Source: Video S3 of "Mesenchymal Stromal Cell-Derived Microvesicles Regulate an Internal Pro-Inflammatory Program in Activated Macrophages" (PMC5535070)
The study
The authors collect microvesicles from the culture medium of mouse adipose-derived mesenchymal stromal cells (MVs-MSCs) and test what they do to activated macrophages, in culture and in a mouse peritonitis model.

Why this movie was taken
It belongs to the live-imaging experiments on contact between vesicles and macrophages. Bone marrow-derived macrophages from C57BL/6 mice, polarised to the M1 state with IFN-γ and LPS, are grown as a monolayer and given a single dose of vesicles pre-labelled with PKH26, a red fluorescent dye. A separate movie shows a dye control without vesicles. One panel: grey is the transmitted-light view of the cells, red is PKH26. Imaged on a Zeiss LSM 880 laser scanning microscope; the methods say images and videos were acquired during 4 h, but no clock is printed and the frame interval is not given. Scale bar 50 µm. It is not stated when the vesicles were added relative to the first frame, or whether the whole file shows one field.

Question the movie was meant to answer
Do the labelled vesicles associate with the macrophages, and if so, where and when?

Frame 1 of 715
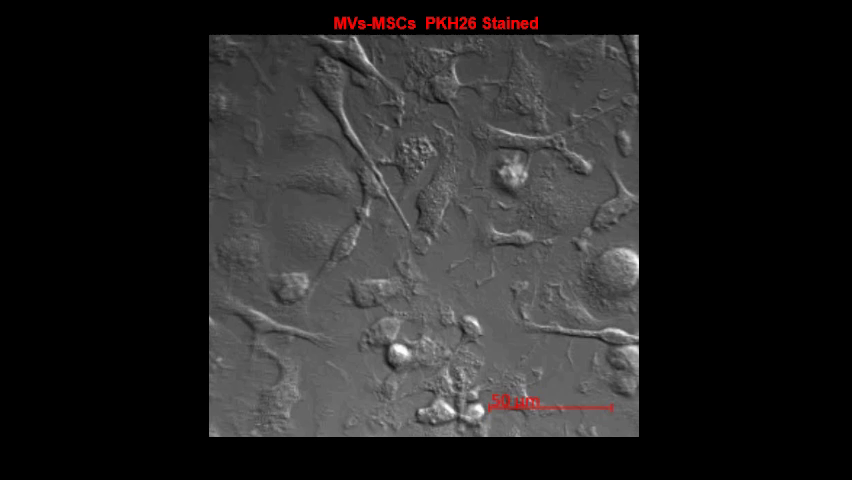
The culture is a sparse monolayer of bone marrow-derived macrophages, professional phagocytes that IFN-γ and LPS have pushed toward the inflammatory M1 state. Such cells survey their surroundings with actin-driven ruffles and protrusions, and take up particles by phagocytosis, macropinocytosis or receptor-mediated endocytosis, passing them to endosomes and lysosomes. The experiment offers them membrane vesicles shed by stromal cells. PKH26 sits in the vesicle lipid bilayer, so its signal should report where vesicle membrane goes, although the dye can also form aggregates or transfer between membranes; and co-localisation alone cannot separate surface binding from internalisation or fusion.

The macrophages are attached and strikingly varied in shape. Some are drawn out into spindles with processes tens of micrometres long, others lie flat with granular, ruffled margins, and one near the field's centre is packed with round vacuole-like bodies, suggesting active endocytosis. A few are compact and rounded, probably loosely attached, or dying. Thin strands between cells may be retraction fibres or fine protrusions.

No PKH26 signal is discernible on the cells or between them, so there is no detectable vesicle association yet. Vesicles may not have been added, may not have settled into the focal plane, or may be too dim to detect.

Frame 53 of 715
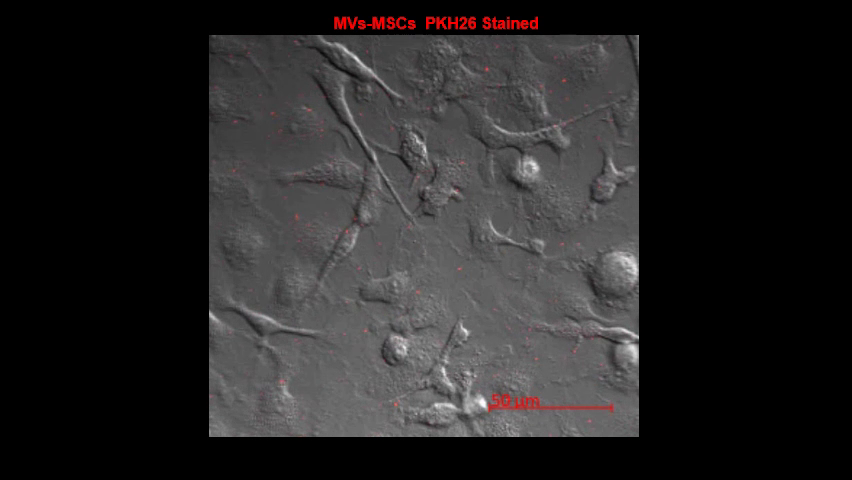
Vesicles have now reached the macrophage layer, and some are making contact with cells. No PKH26 signal is detectable through frame 11; puncta appear in part of the field at frame 13 and across it by frame 15, roughly double in number by frame 27, then level off. So fast an onset is hard to explain by submicrometre vesicles sinking or by slow dye release. Delivery with added medium fits, but so would a change in what was recorded, so vesicles may have been present earlier. About half the puncta lie over cells, which cover a little over half the field: contact begins as chance encounter. Dye aggregates would look similar.

The clearest cell-associated punctum stays at a side protrusion of the granular central macrophage from about frame 18 onward, even as that cell shortens and contracts, which points to attachment more than passing overlap. Whether it is bound outside or already engulfed cannot be told.

The macrophages keep remodelling: the small bipolar cell nearby spreads a broad lamella, and the vacuole-packed cell becomes more compact. Since such movement began before the signal appeared, it need not be a response to vesicles.

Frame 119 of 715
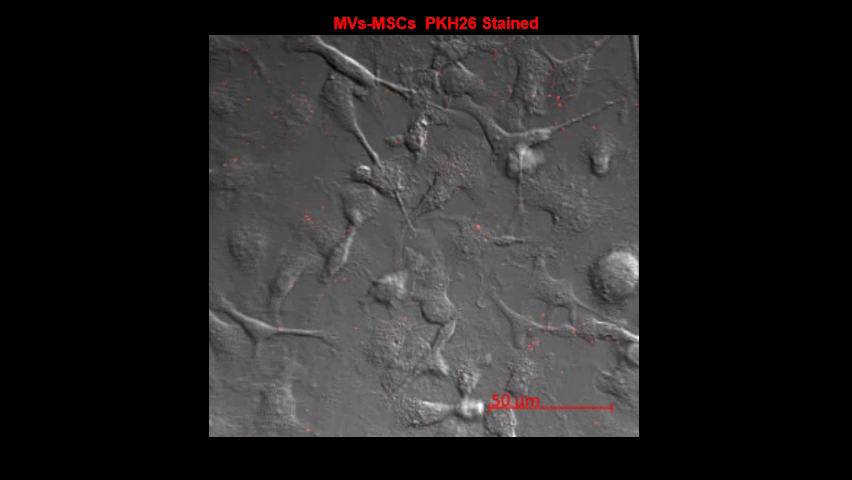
Individual macrophages begin to gather vesicle label, although the population as a whole has not yet concentrated it: a little over half the puncta lie over cells, no more than the cells' share of the field would give by chance. The vacuole-packed macrophage gains PKH26 puncta on its body and side process, clearly by frame 97. The small bipolar cell acquires bright puncta at its broad end from about frame 75, and these remain as it flattens. A cluster also builds on a flat cell in the upper right, and smaller puncta line the right-hand spindle cell, while a bright pair below that cell still lies on bare substrate. Moving cells probably sweep up vesicles they touch, and clustering could reflect endosomal sorting, though surface capping or dye aggregates remain possible, and a single transmitted-light overlay cannot prove uptake.

The central macrophage keeps its marginal punctum, now dimmer, and gains faint puncta across its granular lamella. One rounded cell in the lower part of the field flattens into a broad, speckled sheet and gains a few puncta, so it was alive rather than dying, as I had allowed. Its spreading enlarges the area available for contact, but nothing here shows that vesicles triggered it.

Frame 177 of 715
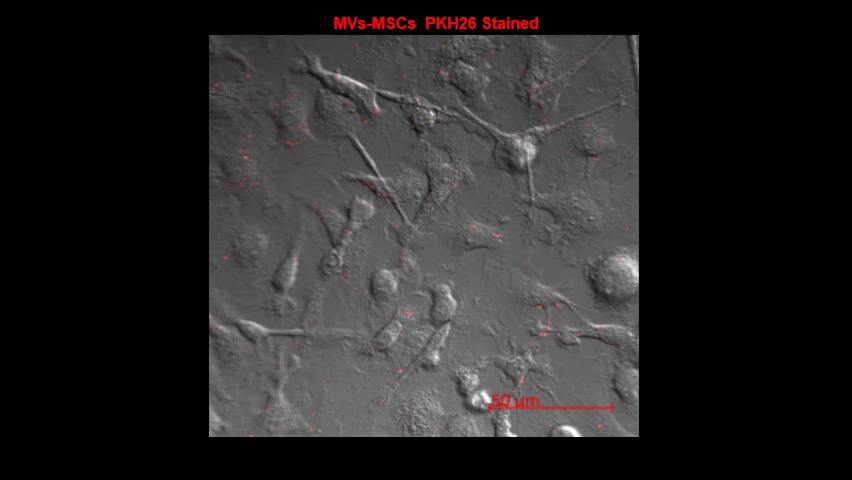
The macrophages are now concentrating vesicle label and carrying it as they move. The share of PKH26 puncta lying over cells climbs to about 75% in frames 147–177, from a little over half before frame 119, while the area the cells cover barely changes; that argues for attachment or uptake over chance overlap. The vacuole-packed macrophage draws in its side process by about frame 148, bringing the punctum there toward its body, then rounds up against the neighbouring long process, still labelled. Just below, a cell's rounded end flattens into a pointed protrusion, where puncta gather between frames 129 and 138 and then remain; some may simply have come into focus as it flattened.

The right-hand spindle cell meets a bright pair of puncta that had lain on bare substrate: from about frame 139 they sit against its left process, and they stay there as it shortens. This looks like capture by contact.

A broad, flat macrophage in the lower part of the field narrows into a compact body with puncta mostly at one end. Rearward membrane flow or endosome sorting could cause this; surface-bound label would look the same. The large rounded cell at the right edge stays unlabelled, so association varies between cells.

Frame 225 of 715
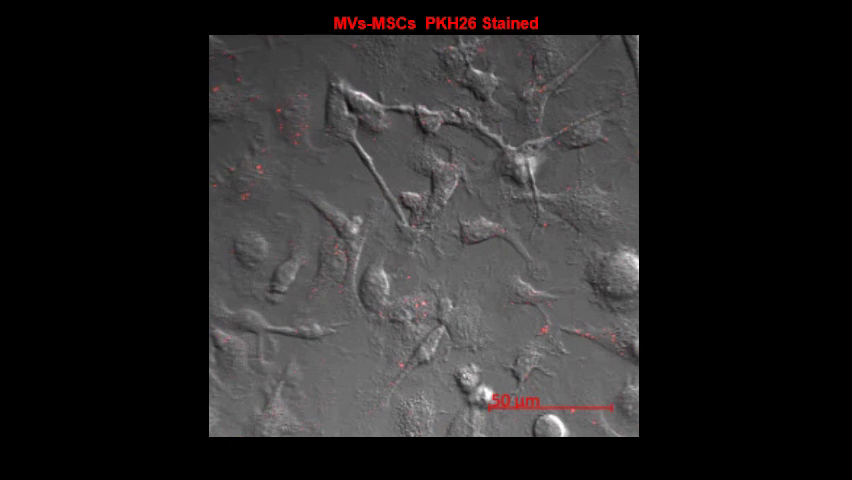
The macrophages keep crawling and reshaping with vesicle label aboard, and about four in five PKH26 puncta now lie over cells. The compact macrophage low in the field respreads by about frame 201, and its puncta spread with the granular cytoplasm on the side they already occupied; by frames 213–225 the brightest sit at the flank facing a rounded neighbour. The label thus moves with the reshaping body, whether in endosomes or on the surface, and is not visibly carried to the cell centre. That rounded neighbour flattens abruptly after frame 217 yet shows little label, so spreading alone does not ensure association.

Near the centre, a labelled cell withdraws its pointed protrusion and contracts toward the long process's tip, its puncta moving with it. The small bipolar cell sends out a thin tail. Puncta on both dim by frame 225; a focus shift is as likely as dye loss.

The cluster captured beside the right-hand spindle cell stays put as that cell withdraws its process, and now lies at the end of a strand from a small neighbour. Contact did not let the first cell carry it off.

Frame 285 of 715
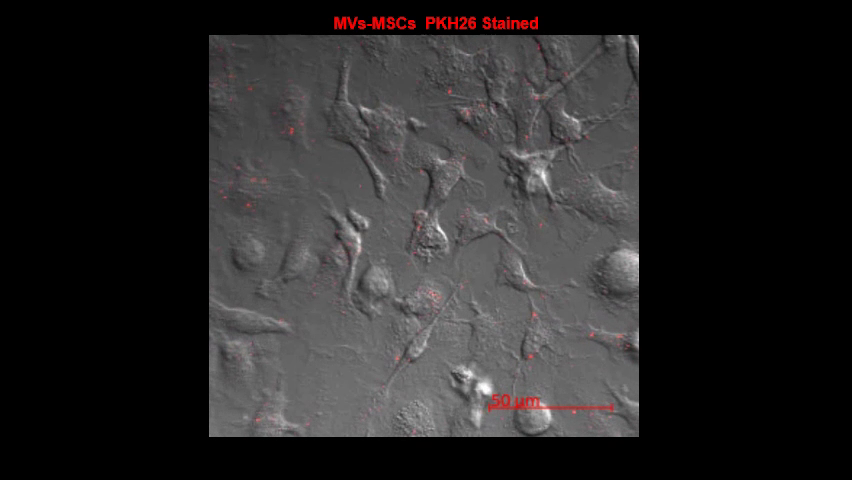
The macrophages are breaking long cell-to-cell connections and pulling themselves into new shapes, as actomyosin contraction and loss of adhesion would allow. The bridge across the upper centre thins and parts first on its right side, by about frame 255, then on its left by frame 275. The small cell suspended in it spreads into a granular lamella, and its few PKH26 puncta become several bright ones. It may have collected vesicles while spreading, or flattening may have brought existing label into focus. The long process also retracts from the central cells, leaving fine fibres.

At that former contact, the compact labelled macrophage appears to extend into a thick, vacuolated body with puncta along one side, though overlap with its neighbour hides the boundary. Label over the granular macrophage below persists, consistent with stable retention, but not proof of internalisation.

To the right, the small macrophage whose strand reaches the captured cluster begins to draw it along: from about frame 241 to frame 285 the cluster, stationary before, follows the strand for about 6 µm. Label can therefore be towed by a slender process while still well away from the cell body.

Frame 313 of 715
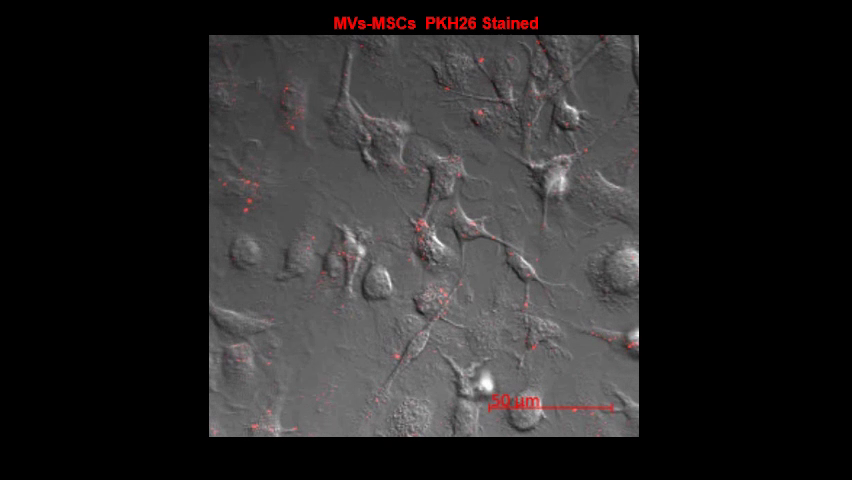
The macrophages are withdrawing protrusions and rearranging contacts, and their vesicle label stays with them. The vacuolated body at the centre pulls away from the labelled macrophage above, leaving a narrowing strand and short spikes, probably retraction fibres, by frames 299–308. This suggests two cells in contact, not one extended cell. As its ruffled end smooths and contracts, PKH26 puncta stand out beside the strand and over the body.

Much of that brightening is not biological gathering: between frames 303 and 307 the label summed over the whole field nearly doubles, in distant cells too. Uptake could not do this so quickly; a shift of focus probably did.

The small, spread cell beside them folds in its ruffle, becomes stellate and extends a process to the upper macrophage. Farther right, a ruffled cell draws in its broad lobe, and the cluster on its slender process keeps moving toward it, by a further 6 µm or so. This is towing or transport along the process, without visible engulfment. A rounded neighbour smooths while remaining almost unlabelled, again showing that association is uneven.

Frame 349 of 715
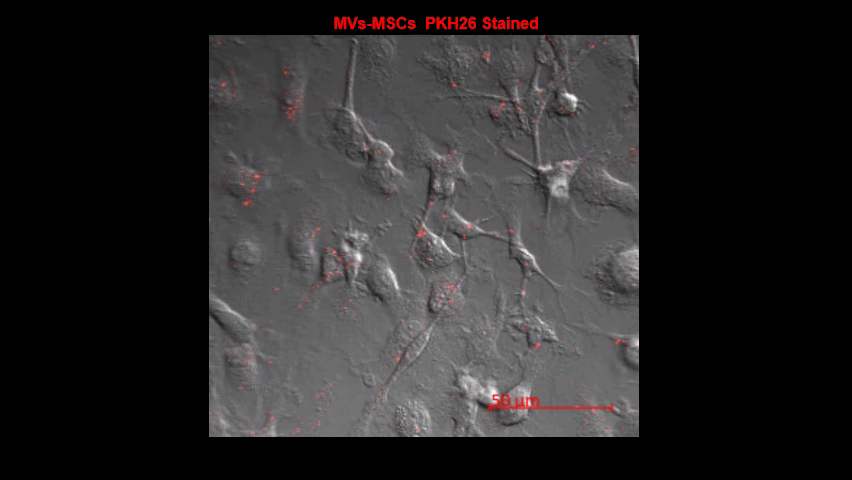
The macrophages are redistributing vesicle label as they respread, without clear further accumulation: the label summed over the field stays nearly level. The vacuolated macrophage at the centre relaxes from a contracted body into a flatter, granular one by frames 343–349, yet its densest PKH26 cluster stays where the strand joins the macrophage above. Label held there may be tethered at the contact or in endosomes that have not moved inward; scattered puncta over the body are now fewer. The granular cell below keeps its puncta over its interior, again consistent with retention. Farther right, the cluster on the slender process advances another 5 µm toward its cell, so one cell is bringing label in.

To the left, a ruffling macrophage keeps puncta on one side, and more line an apparent process reaching away from it. Its rounded neighbour spreads a lamella after about frame 331 but stays nearly unlabelled, strengthening the case that spreading alone does not bring association.

Lower down, a branched cell draws in its arms by about frame 331 and meets a bright, rounded body by frame 343. That body then looks less distinct; engulfment, flattening and overlap are all possible.

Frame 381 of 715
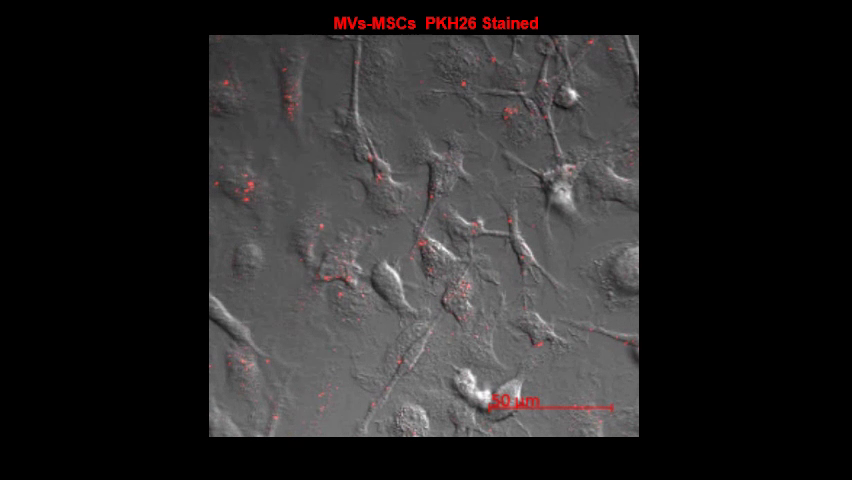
A small macrophage right of the central group brings vesicle label in along a slender process, the clearest inward movement so far. The PKH26 cluster on this process travels about 9 µm between frames 349 and 381 and reaches the foot of the cell body, while the process beyond it thins. Transport along the process, or retraction of membrane with label bound to it, could both do this.

Elsewhere macrophages keep label as they contract, detach and respread. The granular cell below the vacuolated macrophage becomes angular and draws away from the tip of the long process beneath it by frames 376–381. Its puncta travel with it, spread over the body, while the bright punctum on that process stays behind. The vacuolated neighbour still holds its densest cluster at the strand.

At upper left, the cell at the foot of a long process spreads a broad lamella and shows brighter puncta near the junction from about frame 365. These persist, so it may have gained label, or flattening brought it into focus. The ruffling macrophage at left flattens, leaving puncta along its lower margin, whereas its neighbour contracts into a tailed teardrop, still almost unlabelled. Lower down, the branched cell becomes smooth and compact beside a body that remains distinct, giving no support for engulfment.

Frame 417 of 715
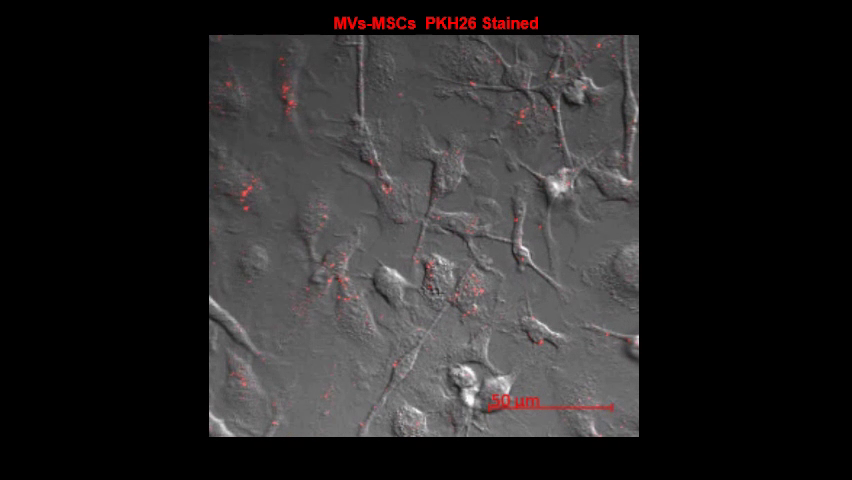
The vacuolated macrophage releases its contact with the cell above, and most of the vesicle label held there goes with it. Its dense PKH26 cluster stays at the strand through frame 393. As the contact parts by frame 399, the cluster breaks up, and by frames 405–417 puncta line one side of the vacuole-filled body, with only a small spot at the strand's tip. The label was therefore not simply tethered to the neighbour. Endosomes released from a stretched cell edge could move this way, but surface-bound vesicles drawn in by retracting membrane would too.

The granular cell beside it flattens and touches the long process's tip again, its puncta spread over the interior, so retention survives another shape change. The teardrop-shaped cell withdraws its tail and keeps a fine thread toward the vacuolated macrophage, yet remains almost unlabelled: proximity to a labelled cell has not brought visible transfer.

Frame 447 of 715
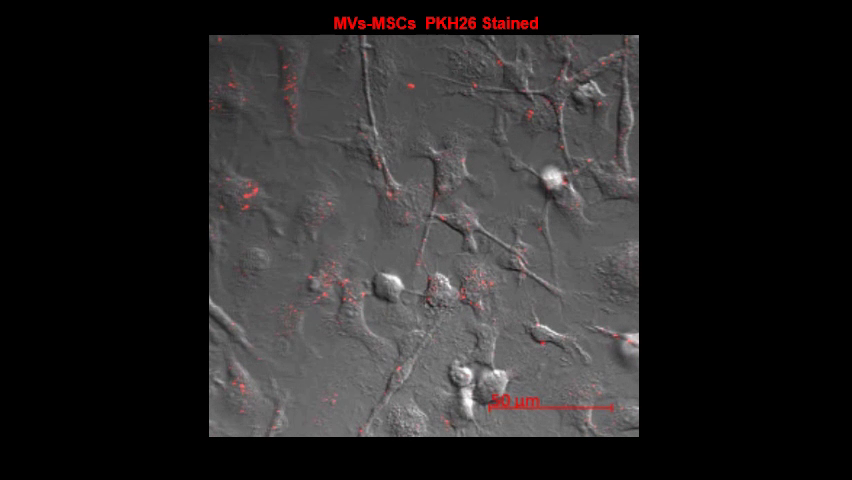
The small spindle macrophage right of centre pulls in its upper arm and again brings vesicle label toward its cell body, as it had along its lower process. The brightest PKH26 punctum on the arm moves about 14 µm down it as it shortens, reaching the body by about frames 432–437. The cell then flattens with several puncta over its middle. Endosomes moving along microtubules or surface vesicles dragged by retracting membrane could both do this. A nearby tailed cell behaves differently: its bright punctum stays at one margin as the tail lengthens, showing lasting contact without visible inward movement.

The stellate cell farther up rounds into a compact ball from about frame 432, leaving a flat, labelled cell distinct beside it. Contraction, detachment or early death could explain this. The teardrop cell also rounds, still almost unlabelled. The large rounded cell at the right edge has flattened and shows only faint puncta.

A bright particle over bare substrate is visible from about frame 435 and shifts by a micrometre or two from moment to moment. A similar one had flickered in and out nearby since about frame 361, so this is probably loosely held or floating label, perhaps an aggregate, not a new arrival fixed to the substrate.

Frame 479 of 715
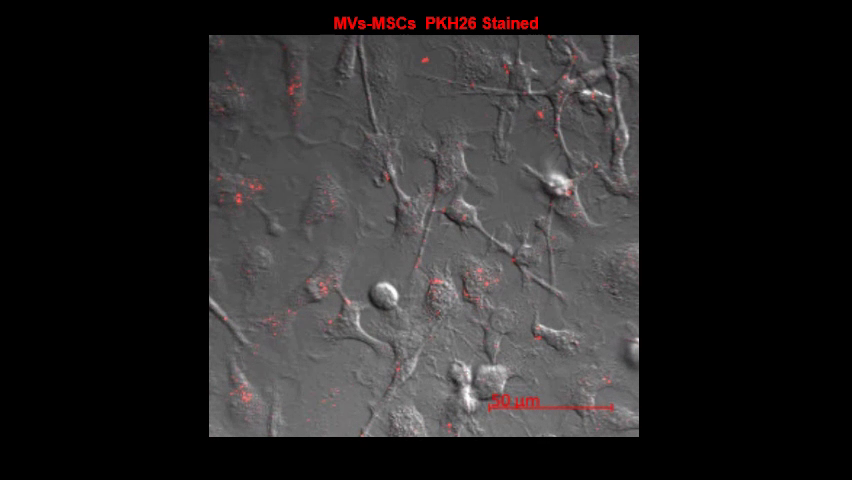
The macrophages keep reshaping around retained vesicle label, and some of it shifts within cells. The vacuolated macrophage flattens while its PKH26 puncta, first mostly along one side, form a denser patch near its upper margin by frames 468–479. Endosome clustering or sweeping of surface-bound label could do this. The granular cell beside it keeps puncta over its interior and near edge. To the left, the labelled mass around the ruffling macrophage resolves into two bodies, probably cells that had overlapped: most puncta crowd over the left one, and one lies on the thinning strand between them.

The teardrop cell becomes a smooth sphere and its thread fades away, consistent with weakening adhesion; it stays almost unlabelled.

In the upper right, a flat macrophage draws away from a bright cluster it had long held at its edge, which now lies beside it on the substrate, so not all association is permanent. The small spindle cell rounds by frame 468, leaving its body with little label and one bright punctum where it meets the long process, so lasting inward transport there is doubtful. The particle over bare substrate drifts roughly 10 µm and is still not attached to any visible cell; an unseen thin protrusion could be carrying it.

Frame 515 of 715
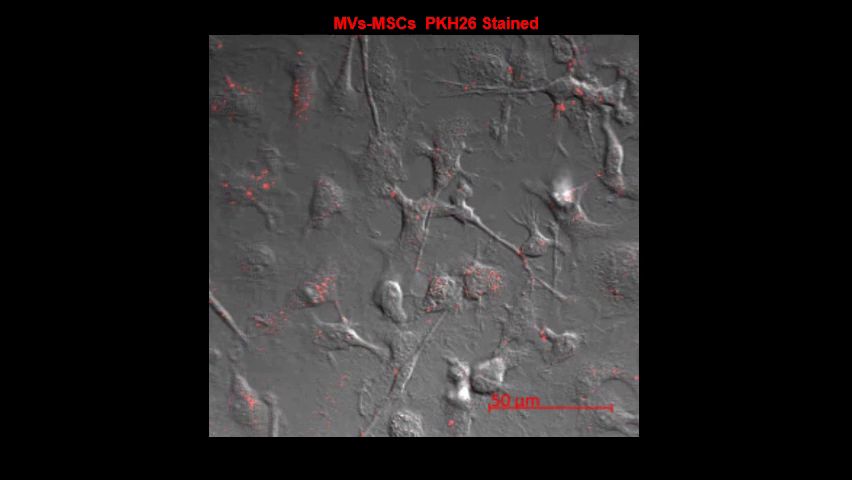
The branched macrophage in the upper right pulls in a long arm and gathers vesicle label toward its body. PKH26 puncta line this arm at frame 479, and the cluster that a flat macrophage had left on the substrate meets the arm by about frames 499–503. The arm then thins and retracts, leaving a fading strand at its far end, and by frame 515 the puncta crowd at its base. The cluster probably joins them, showing how retraction could collect loose label as well as carry bound vesicles inward; it also means one cell's label can pass to another by way of the substrate. Internalisation is still unproven. The neighbouring thick spindle separates from its upper portion and tapers.

The vacuolated macrophage loses its dense upper patch, its puncta scattering toward other margins, so that clustering was temporary. The granular cell still keeps its label. The large cell at the right edge, unlabelled while it was domed, shows its first distinct puncta now that it is flat.

The smooth spherical cell puts out a lobe from about frame 497 and elongates. It was alive and able to respread, so its earlier rounding was reversible, yet it remains almost unlabelled.

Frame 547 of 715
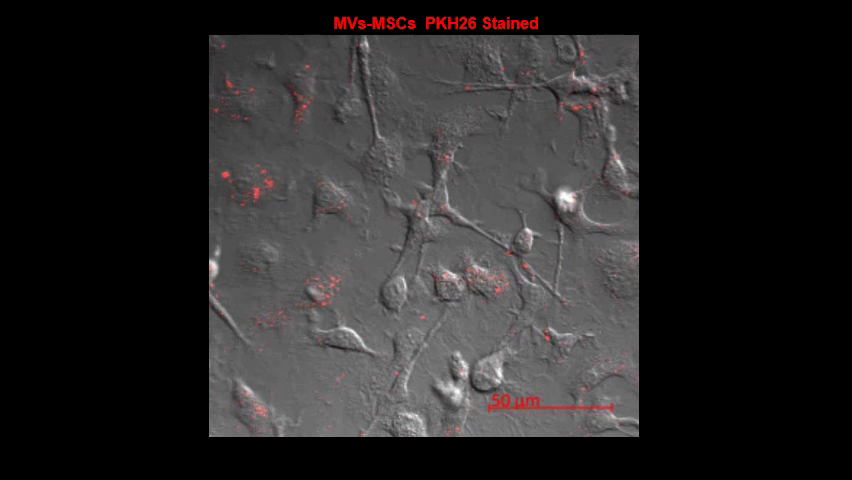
The macrophages keep shifting their vesicle label as they contract. The vacuolated macrophage, now at the long process's tip, draws into a compact, angular body, and its PKH26 puncta thin out and lie mainly along its upper margin by frames 536–547. Endosomes may be clustering there, or the cell body may be rising out of focus. One punctum at its lower edge is left behind as the cell shortens and wanders a few micrometres, so not all associated label was firmly held. Its granular neighbour stays heavily labelled, with puncta crowding toward the far side. In the upper right, label at the branched cell's retracted arm shifts into a row under its body, along the border with a flat cell beneath; which of the two holds it cannot be told.

A large bright particle appears beside a heavily labelled macrophage at far left by frame 531 and remains, suggesting late arrival of label, perhaps an aggregate.

The re-elongated smooth cell now extends a process to a labelled neighbour yet stays almost unlabelled, so apparent contact brings no visible transfer.

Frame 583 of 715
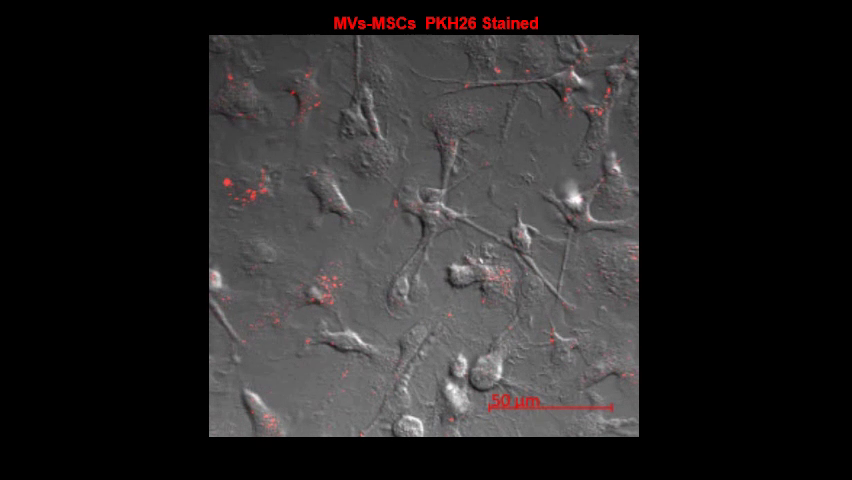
The macrophages are sorting themselves into labelled and nearly unlabelled regions as they contract and spread. The vacuolated macrophage rounds against the granular one and loses its remaining visible PKH26 puncta by about frames 559–567, while the granular cell keeps a dense patch on the far side. Label may have risen out of focus with the rounding body or shifted beneath it; transfer across the contact is possible, but no puncta are seen crossing.

The smooth cell, unlabelled through all its earlier shape changes, shows its first puncta from about frame 563, in the thin skirt it spreads at its lower end. Label can therefore be acquired, or become visible, late.

In the upper right, the row of puncta divides as the branched and flat cells draw apart, so both hold some of it. Farther down, a small cell flattens but its bright cluster stays on a thin arm, showing lasting association without movement inward.

A punctum on apparently open substrate below the central pair drifts steadily by about 11 µm, perhaps carried by an unseen thin protrusion. The large particle at far left persists beside its labelled macrophage without visible engulfment.

